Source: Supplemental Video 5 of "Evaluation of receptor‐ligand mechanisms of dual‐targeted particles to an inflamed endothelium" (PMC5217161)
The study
The authors coat 500-nm fluorescent polystyrene spheres with controlled densities of two ligands, sialyl Lewis A (sLeA, binds selectins) and anti-ICAM-1 antibody (aICAM), and test how the coating affects interaction with inflamed vessel walls in blood flow.

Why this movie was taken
It is part of a series varying the ligand ratio at a constant total density of 10,000 sites/µm². Particle I has target densities of 7,500 sLeA and 2,500 aICAM sites/µm². A mesenteric vein (selected veins 100-200 µm wide) of an anaesthetised C57BL/6 mouse is filmed by intravital fluorescence microscopy (25x oil objective). TNF-α was applied topically; particles were injected intravenously 3 min later and imaged for another 5 min. Green is particle fluorescence. Single panel; methods state recording every 10 ms, but playback timing is not given; no clock or scale bar.

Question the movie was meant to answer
How do particles with this ligand mix behave in the inflamed vein, and do they interact with its wall?

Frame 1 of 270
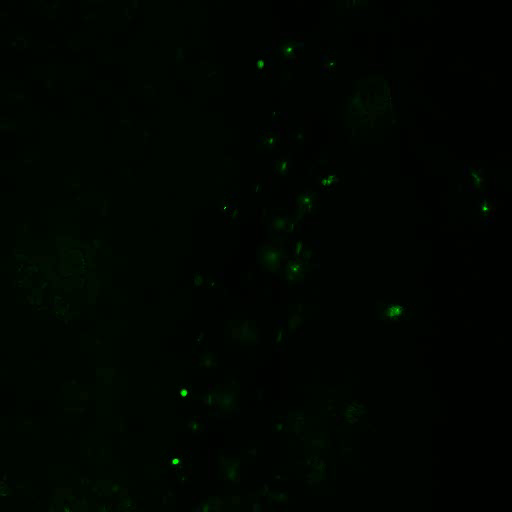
The system is an inflamed mouse mesenteric vein whose endothelium is being tested as a trap for 500-nm spheres. From other work, TNF-α makes venular endothelium display E-selectin and more ICAM-1, and brings up P-selectin in mice. Selectins form fast, short-lived bonds that slow leukocytes into rolling, and firmer ICAM-1 binding by integrins then stops them. If this is Particle I, its sLeA mimics the leukocyte's selectin ligand and its sparser anti-ICAM-1 supplies the firm grip; the file order fits Particle J, whose mix I do not know, at least as well. With only minutes of TNF-α, stored P-selectin and the ICAM-1 already present probably matter more than newly made protein. In mouse cremaster, surgical exposure alone brings stored P-selectin to the surface within minutes (PMC4396399).

Only the particles are labelled, so blood cells and endothelium are largely unseen, and the vein's course has to be inferred from the elongated band of particles. Particles have already reached this vein and lie at different depths: some are compact and sharp, including two very bright ones along one flank of the band, while others are diffuse, probably above or below focus. Several faint ones are drawn out along the band, as expected if flow carries them during an exposure. The compact ones may be held on the wall, and the larger irregular spots may be clusters or particles taken up by leukocytes, but one frame cannot show binding; staying put against flow would.

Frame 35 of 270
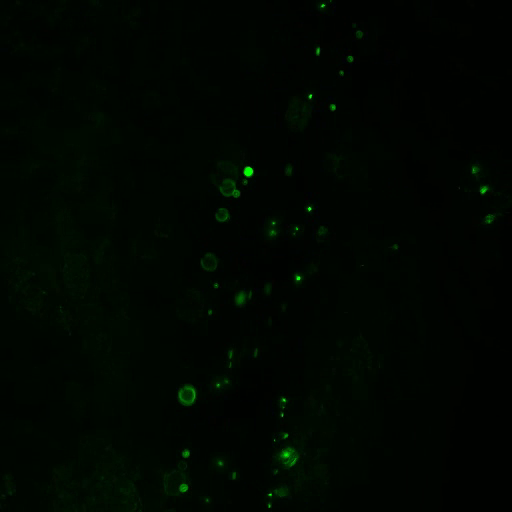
The vein wall is now holding a few particles while most of the population keeps moving past. One of the two bright particles on the flank has kept its place since the start, apart from a small sway shared with the tissue, and another in mid-band has held for much of the interval. That supports firm arrest, though it cannot show whether anti-ICAM-1, sLeA or both hold them. Three particles beside the main band also stay put, perhaps in a smaller vessel.

Near the same flank, a bright particle and its neighbours travel along the vein, away from the held one, with their spacing almost unchanged. Such matched speed suggests transport in a shared layer of flow more than independent, jerky selectin rolling. Streaked neighbours are probably moving faster. The rings are particles out of focus, not cells. The irregular cluster off the band has left its place or the focal plane, so its arrest is unproven.

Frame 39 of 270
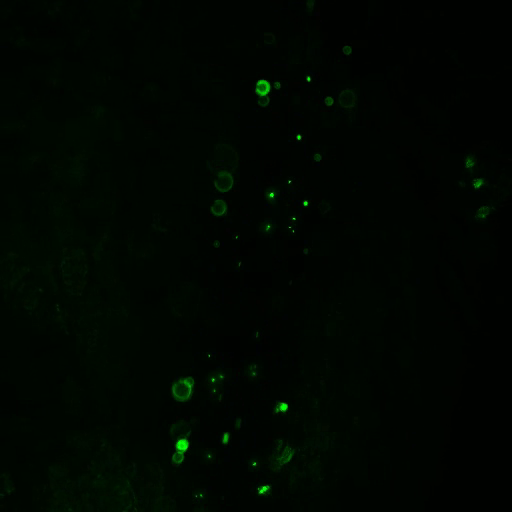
The vein wall is slowing particles to different degrees, so the population now splits into held, creeping and fast. The ringed particle on the flank still holds, as do at least six others along the band; they shift only with the tissue. The bright traveller on that flank nearly stalls, then advances abruptly along the vein while those neighbours stay put, which argues against a general surge of flow. Its spacing from its close companion also changed, so my earlier shared-flow-layer reading now looks weak.

A second bright particle separates from the striated spot farther back and creeps the same way in small steps, leaving that spot in place but dimmer. Stalling and creeping fit brief selectin-sLeA bonds breaking and reforming, with anti-ICAM-1 possibly adding holds. Collisions with unseen red cells, or carriage on rolling leukocytes, could look similar. The traveller's change into a ring probably reflects a shift in depth or focus, so it does not by itself show detachment.

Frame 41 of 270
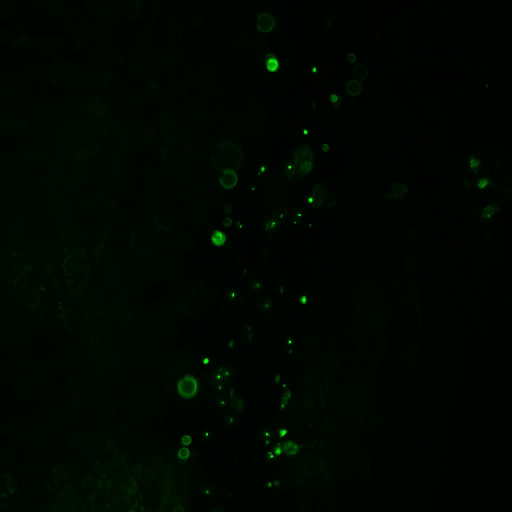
The vein wall is keeping a small bound population while most particles pass through, and some that looked held are actually creeping. The large ringed particle on the flank and the triplet beside it move only with the tissue, while a smaller ring that touched the large one is gone, presumably carried on. In the downstream part of the band, several particles shift along the vein farther than firmly held neighbours, so arrest may be less common there than I implied.

The bright flank traveller now advances in two similar steps rather than stalling. Its faint companion first keeps just behind it and is then gone, while a larger ring lies well ahead; the companion may have run on, or that ring may be a different particle. Losing step in this way suggests separate contacts with the wall, probably brief selectin-sLeA bonds, though different depths in the flow gradient could do the same. Another bright particle appears on that flank, then advances only a short way. It may be newly slowed by the wall, but its earlier path is uncertain.

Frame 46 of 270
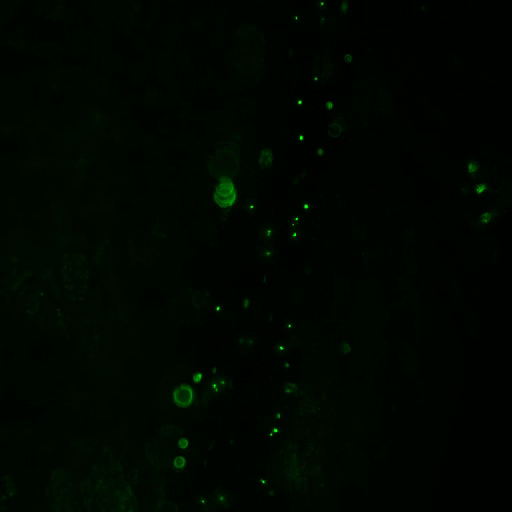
The vein wall is turning over its bound particles: most held ones stay, a few creep, and at least one more is caught. One bright particle on the flank runs on past its neighbours in uneven steps and leaves the field, while the bright one behind it keeps creeping the same way, slowing midway and then speeding up, until it overlaps a held ring. That need not be contact, because both are defocused and may lie at different depths.

In mid-band, a newly arrived particle stops beside a held one, edges forward slightly, then keeps station with it. This sequence fits brief selectin-sLeA bonds preceding a firmer hold, perhaps through anti-ICAM-1, but the ligands cannot be told apart here. Of the two small rings upstream of the large one, the leading ring slowly draws away while the other moves only with the tissue, so that ring is creeping rather than fully arrested. Two faint downstream rings vanish, perhaps released or out of focus.

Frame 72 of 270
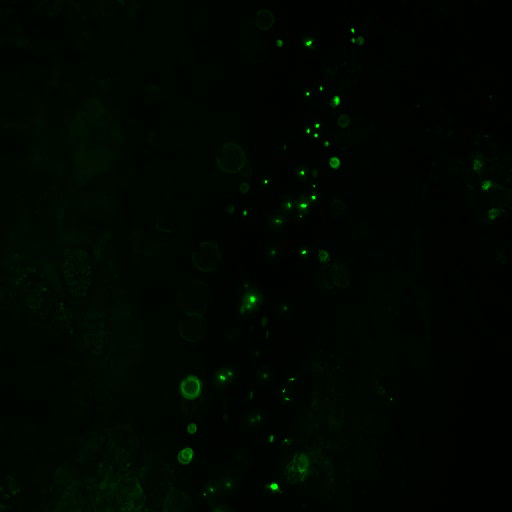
The vein wall keeps a core of bound particles and adds to it slowly, while most particles pass through. In mid-band, at least four held particles stay, as do the large flank ring and its triplet. About halfway through, another particle joins this core: it edges forward slightly along the vein, then keeps station. Farther upstream, between the core and the large flank ring, a particle brakes in view, its steps shrinking over about ten frames until it stops near frame 66 and stays. Both slow-then-hold sequences fit brief selectin-sLeA bonds preceding a firmer grip, possibly through anti-ICAM-1.

Several more particles then crowd around the core and soon clear while the core stays, so that crowding was mostly passage, not capture.

The bright flank traveller that overlapped a held ring slides past and leaves that ring behind, so the overlap was not lasting attachment. The ring itself, held since the previous intervals, is gone by frame 53 while neighbouring rings stay, so it probably let go. Of the two small upstream rings, the leading one again draws away at first, supporting creep. Two particles now sit beside a held one farther downstream, too recently to call bound.

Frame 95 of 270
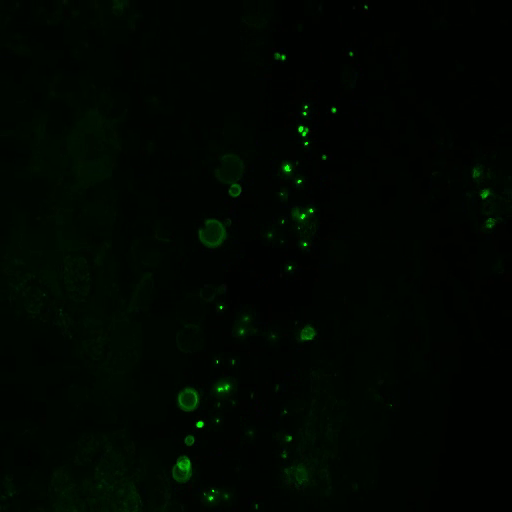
The vein wall is again sorting particles into held and slow-moving ones, and this interval shows sustained creep most clearly. A defocused particle, seen as a large ring, overlaps the held flank ring, then moves off downstream at a fairly even pace without stopping. Its nearly constant defocus suggests it stays at one depth, as expected along a wall. Such even motion fits many brief selectin-sLeA bonds sharing the load, though slow near-wall flow or carriage on an unseen rolling leukocyte could also produce it. Farther down the same flank, a small ring arrives near frame 86, brakes within about three frames beside a large faint held ring, and keeps its place to the end, a capture in the same lane.

In mid-band, a bright particle appears just upstream of the core, edges past and keeps going, fastest at the end. The central core pair stays, so nearness to bound particles did not stop this one. Another ring creeps up from upstream until it overlaps a held one on the flank, suggesting that a slow lane runs there. The leading small ring, which I called creeping, now keeps its distance from its held neighbours, so it has probably gained a firmer hold.

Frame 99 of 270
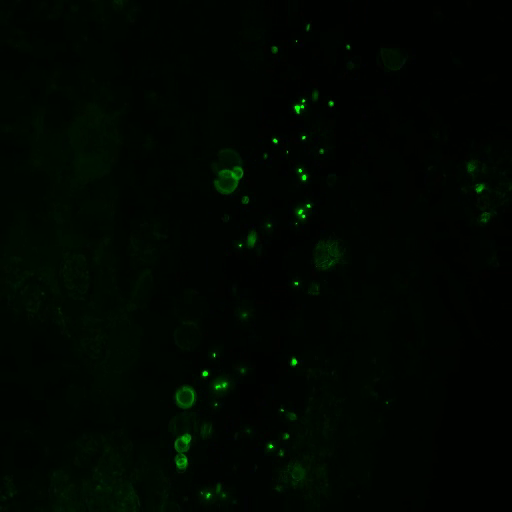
The vein wall keeps its core of bound particles while a slow lane along one flank carries others past, and those travellers now appear to share one rhythm. The large defocused ring continues downstream in three short steps, then advances much farther in the last, overlapping two rings ahead. A compact bright particle farther upstream also moves in short steps and then a longer one, and a ring near it lengthens its last step. The held flank ring stays, but the small ring recently captured downstream slips forward by about its own width around frame 97, so its first hold was not yet firm.

Independent bond breakage would not synchronise separate particles, so my earlier account of the even creep as many brief selectin-sLeA bonds now looks weaker. A common pulse of near-wall flow is likelier, though unevenly spaced frames could mimic it. In mid-band, a particle upstream of the core closes on it progressively and ends beside it, too recently to call held.

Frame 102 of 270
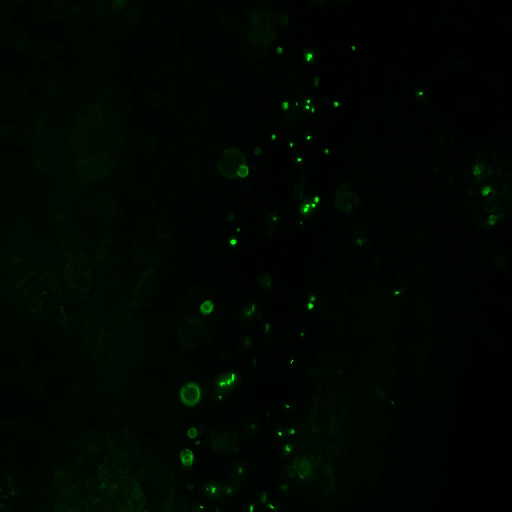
The vein wall keeps its core of bound particles, but the latest arrival creeps past them. At the mid-band core, the particle that had just closed on the pair advances a little each time until it lies just beyond the nearer member. The pair and the tiny particle behind it move only with the tissue, as do the flank ring and triplet. Unless a new particle replaced it, the arrival was slowed rather than arrested.

In the flank lane, the large traveller slides a little farther over the held rings and then disappears. The compact bright particle upstream and a ring behind it seem to take a modest step, a much longer one, then a short one, though that long jump makes their identities uncertain. This supports a shared pulse, or uneven frame spacing. The core arrival shows no matching surge, so it is probably restrained locally, perhaps by selectin-sLeA bonds that break before anti-ICAM-1 secures it. A red cell or rolling leukocyte could also hold it back.

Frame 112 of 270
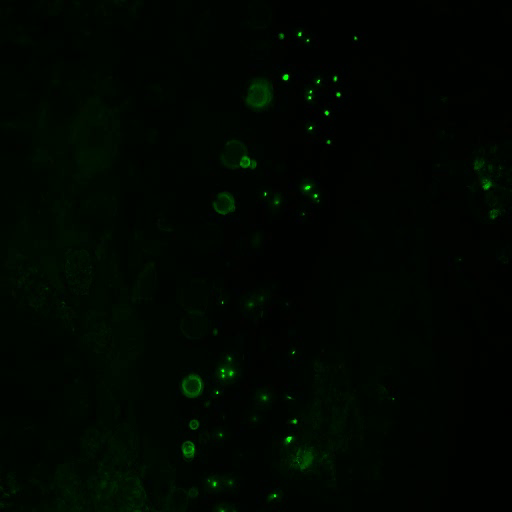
The vein wall keeps most of its bound particles, but this interval shows that some holds end or slip. Below the mid-band core, a bright irregular particle creeps forward, then moves only with the tissue for several frames, then disappears from its place. That looks like temporary capture, with sLeA or anti-ICAM-1 bonds probably giving way under shear. The visitors crowding the core also clear, and one long-held core member slides from slightly behind its neighbour to slightly ahead. It does so in small steps that can be followed frame by frame, so it slipped and was not replaced; its bonds probably break and re-form faster than flow can carry it off. Farther downstream, a traveller pauses beside a held particle and passes on.

On the flank, the ring that was upstream advances past the still-bound small ring's neighbourhood, growing more defocused, so its depth is changing, perhaps along the curved wall. It then slows by about half while other particles keep moving, which favours a local restraint. Earlier, it and a large ring on the opposite side share long and short steps, but these largely follow uneven sampling, which weakens my flow-pulse reading.

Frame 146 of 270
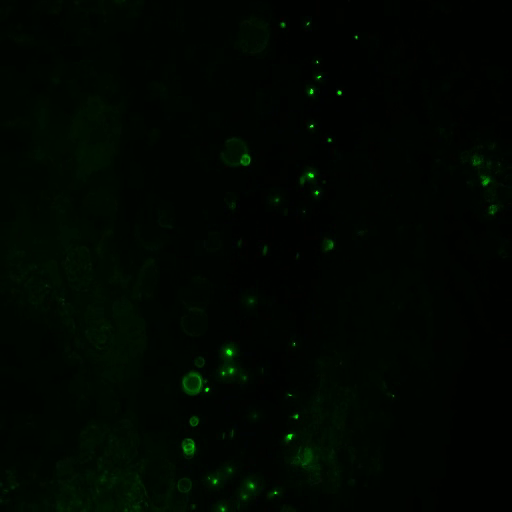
The vein wall adds a new hold on the flank opposite the ringed particle, and elsewhere one bound particle keeps slipping. A large, speckled signal enters along that flank and runs downstream in uneven steps past the band, without stopping. Its large size could reflect a particle, a cluster or a particle-bearing leukocyte far from focus. Only after it has gone by does a compact irregular spot appear behind its path, which then moves nearly only with the tissue. The spot's arrival was too quick to see, so nothing shows whether sLeA braked it or which ligand now holds it.

Elsewhere, three core members, the flank ring and several upstream particles persist while visitors come and go. In the held pair farther downstream, the bright member draws steadily ahead of its fixed neighbour, roughly doubling the gap between them by the end. A particle pushed by flow while its bonds break and re-form would do this. The wall therefore combines durable holds, slow slip and turnover, though most visitors are too brief to follow individually.

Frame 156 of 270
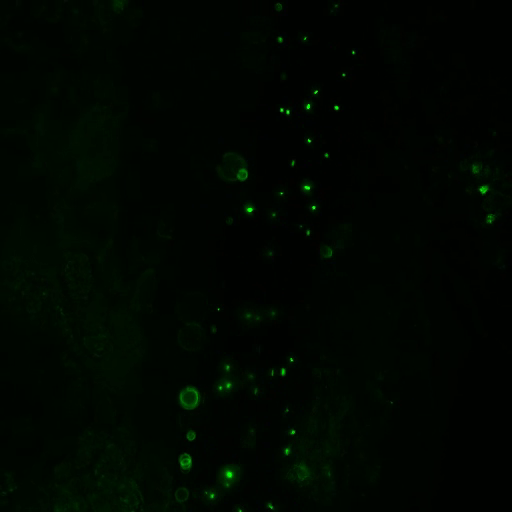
The vein wall slows this interval's clearest traveller only in places, and its durable core does not change. At the mid-band core, the bright third member turns out to be two particles. The bright one pulls away downstream while a dimmer one stays with the held pair, so that brightness was a visitor passing over a bound particle. The visitor moves off slowly, accelerates, then slows by roughly half without stopping. Intermittent selectin-sLeA bonds could brake it in this way, as could a change of distance from the wall, a flow change or red-cell collisions.

The new hold on the flank opposite the ringed particle edges forward a little more relative to the band, then keeps station as it defocuses into a ring. Last time I called it moving only with the tissue, which now looks premature: its grip was probably still tightening, though depth-dependent tissue motion could contribute. The flank ring and many band particles drift together as the tissue shifts back upstream. Two faint spots near a held mid-band particle are too recent to call bound.

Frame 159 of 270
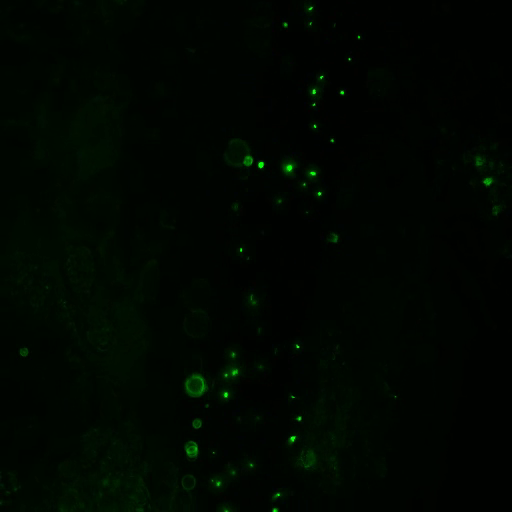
The vein wall, or the slow blood beside it, restrains two bright travellers to different degrees, while the established holds persist. One creeps downstream at a nearly even pace until it draws level with a small held ring in the downstream band. A brighter one appears slightly upstream, at first covers about twice as much ground per frame, then loses roughly a quarter of its speed while the first does not. That mismatch argues against a shared flow pulse and fits separate, perhaps selectin-sLeA, contacts, though differences in depth or red-cell collisions remain possible. The brighter one may be the haloed particle that vanished far upstream, which would mean a fast run before braking, but its identity is uncertain.

The flank ring, mid-band core and newer hold on the opposite flank move only with the tissue, now drifting downstream, so that newer grip looks settled. A dim particle midway also holds as its neighbours clear. One bright arrival just upstream of the core is too recent to call bound.

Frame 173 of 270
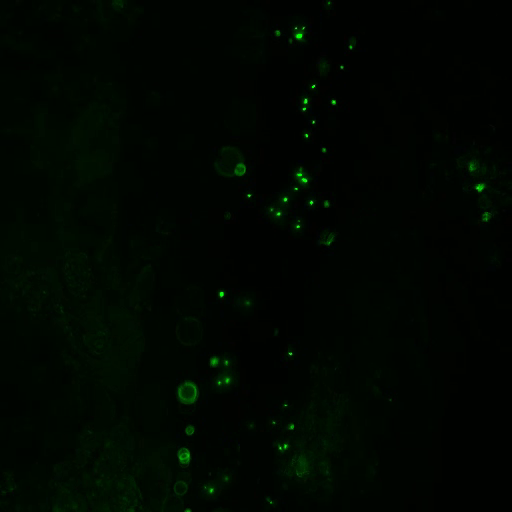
The vein wall, or the slow blood beside it, brakes the two bright travellers at different moments, so speed is not a fixed property of either. If I have followed them correctly, the one that had crept level with the small downstream ring now runs about four times faster than its brighter neighbour, then slows before leaving the field. The brighter one moves slowly, surges to about three times that pace midway, and slows again beside held particles near the downstream end, still advancing. This reversal strengthens the case for separate, intermittent restraint, perhaps selectin-sLeA bonds breaking and reforming, although depth changes or red-cell collisions could also do it.

The flank ring, mid-band core, newer hold and a dim downstream particle shift almost only with the tissue, now carried slightly back upstream. The arrival just upstream of the core left its place promptly, so it was not firmly caught. Several visitors gather near the dim holder, and another reaches the core. Most are moving, but at least three particles stop beside the downstream holders around frames 169-171 and keep station through the last few frames. They are candidates for new holds, though a few frames are too short to call them lasting.

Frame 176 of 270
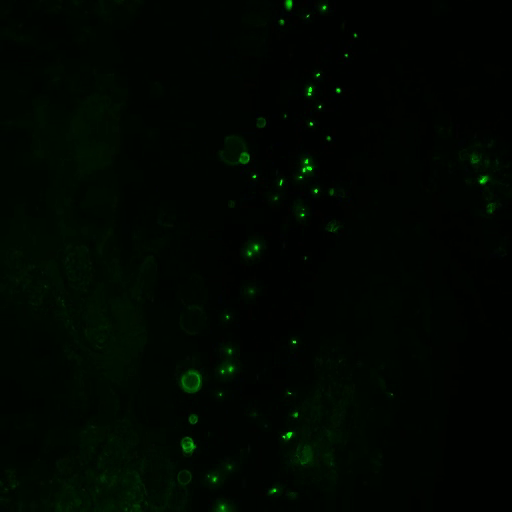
The vein wall keeps its established holds and converts part of the last crowd into new ones. At least three of the particles that stopped beside the downstream holders keep station with them throughout, so that crowding was not only passage. Most of the bright visitors still move on. The dim holder near mid-band outlasts the bright particles around it, and the brilliant particle in the far downstream cluster is gone by the next frame. Another particle briefly overlaps the small flank ring, then clears. Such short stays suggest that weak contacts, or none, are far commoner than firm grips, whichever ligand supplies them.

The core pair, flank rings and downstream holders all shift equally downstream with the tissue. One small particle between the flank ring and the core moves farther downstream than they do, in small steps. That is how a particle restrained near the wall and pushed by flow would move, perhaps on brief selectin-sLeA bonds, though slow near-wall flow or carriage on an unseen leukocyte could look the same.

The new pair just downstream of a dim mid-vein holder is too recent to call bound.

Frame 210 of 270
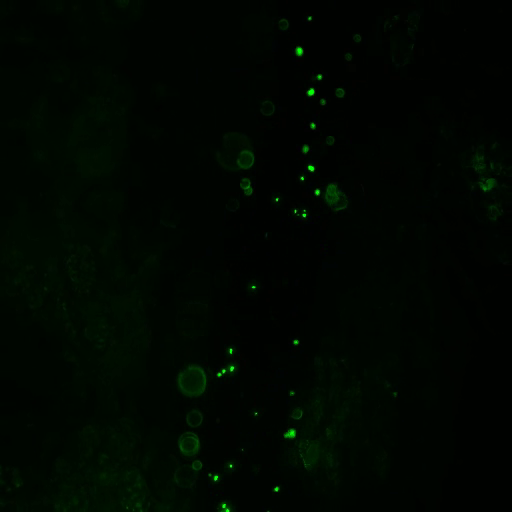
The vein wall gains at least two holds on the flank, both after visible slowing, and an older hold slips. One particle enters upstream of the small flank ring, advances in short, uneven steps and stops by about frame 193. The other is the small particle that was creeping between the flank ring and the core. It breaks away near frame 181, runs past the large flank rings at a steady pace, shortens its steps and stops downstream of them by about frame 188. Each then keeps an almost constant distance from its held neighbours. Release, a short run and renewed braking fit bonds that fail and re-form, but sLeA-selectin and anti-ICAM-1 contributions remain inseparable.

About halfway through, flank particles on both sides spread into larger rings while several mid-vein holders sharpen. This is a focus shift, but it suggests that held particles line a curved wall rather than float at one level.

The new pair just downstream of the dim mid-vein holder left promptly. On the opposite flank, the speckled particle lets go near frame 206, slides a short way and ends overlapping a neighbouring ring as a large defocused body, so it slipped along the wall rather than leaving at once.

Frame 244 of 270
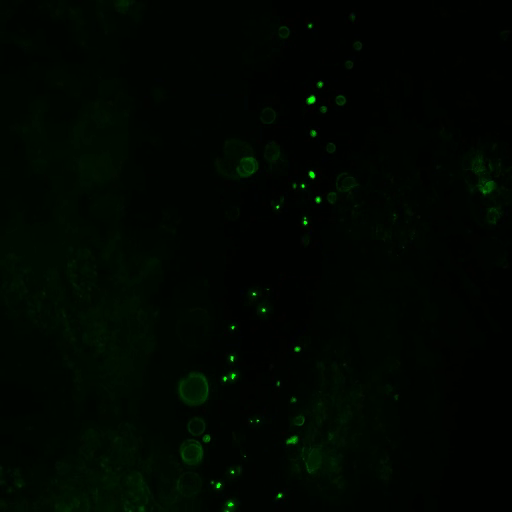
The vein wall reshuffles its bound particles: some let go, move a short way and hold again. On the flank, the particle I listed last time as newly held upstream lets go early in the interval, slides over the larger ring ahead and stops beside the small one. It then moves only with the tissue, so that earlier hold was temporary. In mid-vein, the outermost triplet member appears to creep past its companions in shortening steps and settle just downstream, unless a newcomer replaced it. Both sequences fit sLeA-selectin bonds braking a particle until a steadier grip forms, perhaps with anti-ICAM-1, though collisions or local flow could contribute.

On the opposite flank, the overlapping body clears and the ring beneath persists. That body, or a similar one, keeps station just downstream, so it too may be caught. The other new flank hold and most older ones endure, while several bright visitors leave promptly. Late travellers defocus toward the flank; one overlaps a held ring, too recently to call bound.

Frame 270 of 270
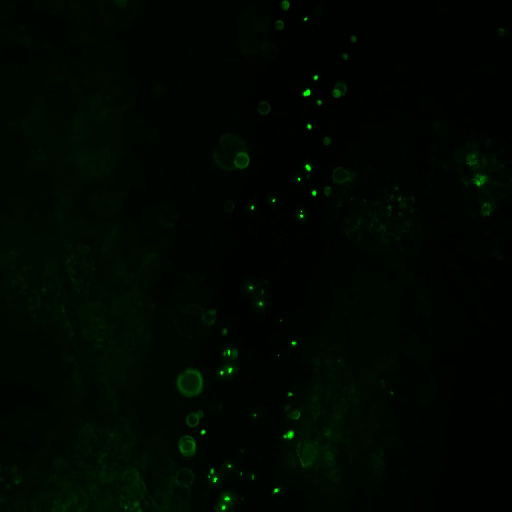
The vein wall ends the recording with its bound population nearly unchanged, while new visitors mostly slip past. The large flank ring, the small ring and its compact neighbour, the mid-band core and about ten downstream particles all shift equally downstream with the tissue, so their holds survive this interval. Their rings swell briefly and end smaller together, which reflects focus rather than loosening.

The late traveller overlapping a downstream flank ring soon clears and leaves that ring behind. The particle that had just settled ahead of the mid-band core keeps its place for several frames, then moves on and is gone by about frame 253, so that second hold was also temporary. A bright visitor, if tracked correctly, passes the downstream group in fairly even steps without stopping. Fresh arrivals beside the small ring, at the core and over another downstream ring are too recent to call bound.

The movie therefore supports wall interaction: a few dozen lasting holds amid brief or absent contacts. sLeA-selectin braking with anti-ICAM-1 anchoring remains plausible, but only single-ligand or uncoated controls could separate their roles.

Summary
TNF-α-inflamed venular endothelium displays selectins and ICAM-1. If these are Particle I spheres, sLeA could brake them through brief selectin bonds and sparser anti-ICAM-1 could hold them. The file order fits Particle J, whose mix I do not know, at least as well. The movie has no clock, so times are frame numbers.

At frame 1 particles already line the vein. By frame 35 the wall holds a few, including the flank particle that defocuses into a large ring and persists to frame 270. By frames 39-46 the population splits into held, creeping and passing particles. The bound population then grows: particles keeping station for at least 15 frames number about 20 at frame 46, 40 at frames 72-112, 55 at 176 and nearly 70 at 260, although changes of focus affect such counts. Of about 42 sites occupied at frame 112, some 37 are still occupied at 260. Holds also end: a flank ring is gone by frame 53 and an irregular particle by 112, while others let go, move a short way downstream and stop again (181-188, 206-216, 221-226). Most visitors leave, though at least three of those that gathered near frame 170 stay. Most held particles move only with the tissue and their rings reflect focus, but one bright particle slips past a fixed neighbour throughout the movie.

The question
The particles do interact with the inflamed wall, but most visits are brief or involve no visible contact. A few dozen hold durably, as the flank ring, its neighbouring group and many mid-vein particles show in frames 112, 176 and 270. Others slow visibly before holding (near frames 66, 88, 187, 193 and 226) or brake and speed up at different moments (156-173), which fits intermittent bonds but also depth changes or collisions with blood cells.

The movie answers the question partly. Wall interaction is clear. The series' IgG control shows streaming particles and no lasting hold in its vein, which suggests that holding depends on targeting, although that clip is shorter and comes from another vein, apparently with faster flow. Rolling is only suggested, and adhesion efficiency is unmeasured because most passing particles cannot be tracked. One coating cannot separate sLeA from anti-ICAM-1, and the particle's identity is itself inferred.

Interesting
One bound particle in the downstream core never quite stops. Between frames 36 and 270 it slips from behind a fixed neighbour to well ahead of it, in small steps that slow with time. Its bonds may break and re-form under shear, with the grip tightening; a crawling carrier cell is an alternative. Confidence is moderate to high for the slip and low for the cause. Selectin or ICAM-1 blockade, with single-ligand particles, would test it.

Several flank particles release and stop again nearby. Bonds may re-form before flow carries a particle away, and captures recur along the same flank. The wall seems to hold particles in patches, with a flank row and mid-vein groups persisting from frames 112 to 270. Endothelial cells or their junctions may differ in selectin or ICAM-1, though flow could also concentrate particles there. Confidence is moderate for the grouping and low for the cause. Co-staining E-selectin, P-selectin, ICAM-1 and PECAM-1, then comparing capture sites with random positions, would test it.

Three irregular signals beside the main band persist from frames 46 to 270. They may be particles in a smaller vessel, or particles taken up by leukocytes or tissue macrophages. Persistence is fairly certain; identity is not. Vessel dye with Ly6G and F4/80 labelling in three dimensions would distinguish these.

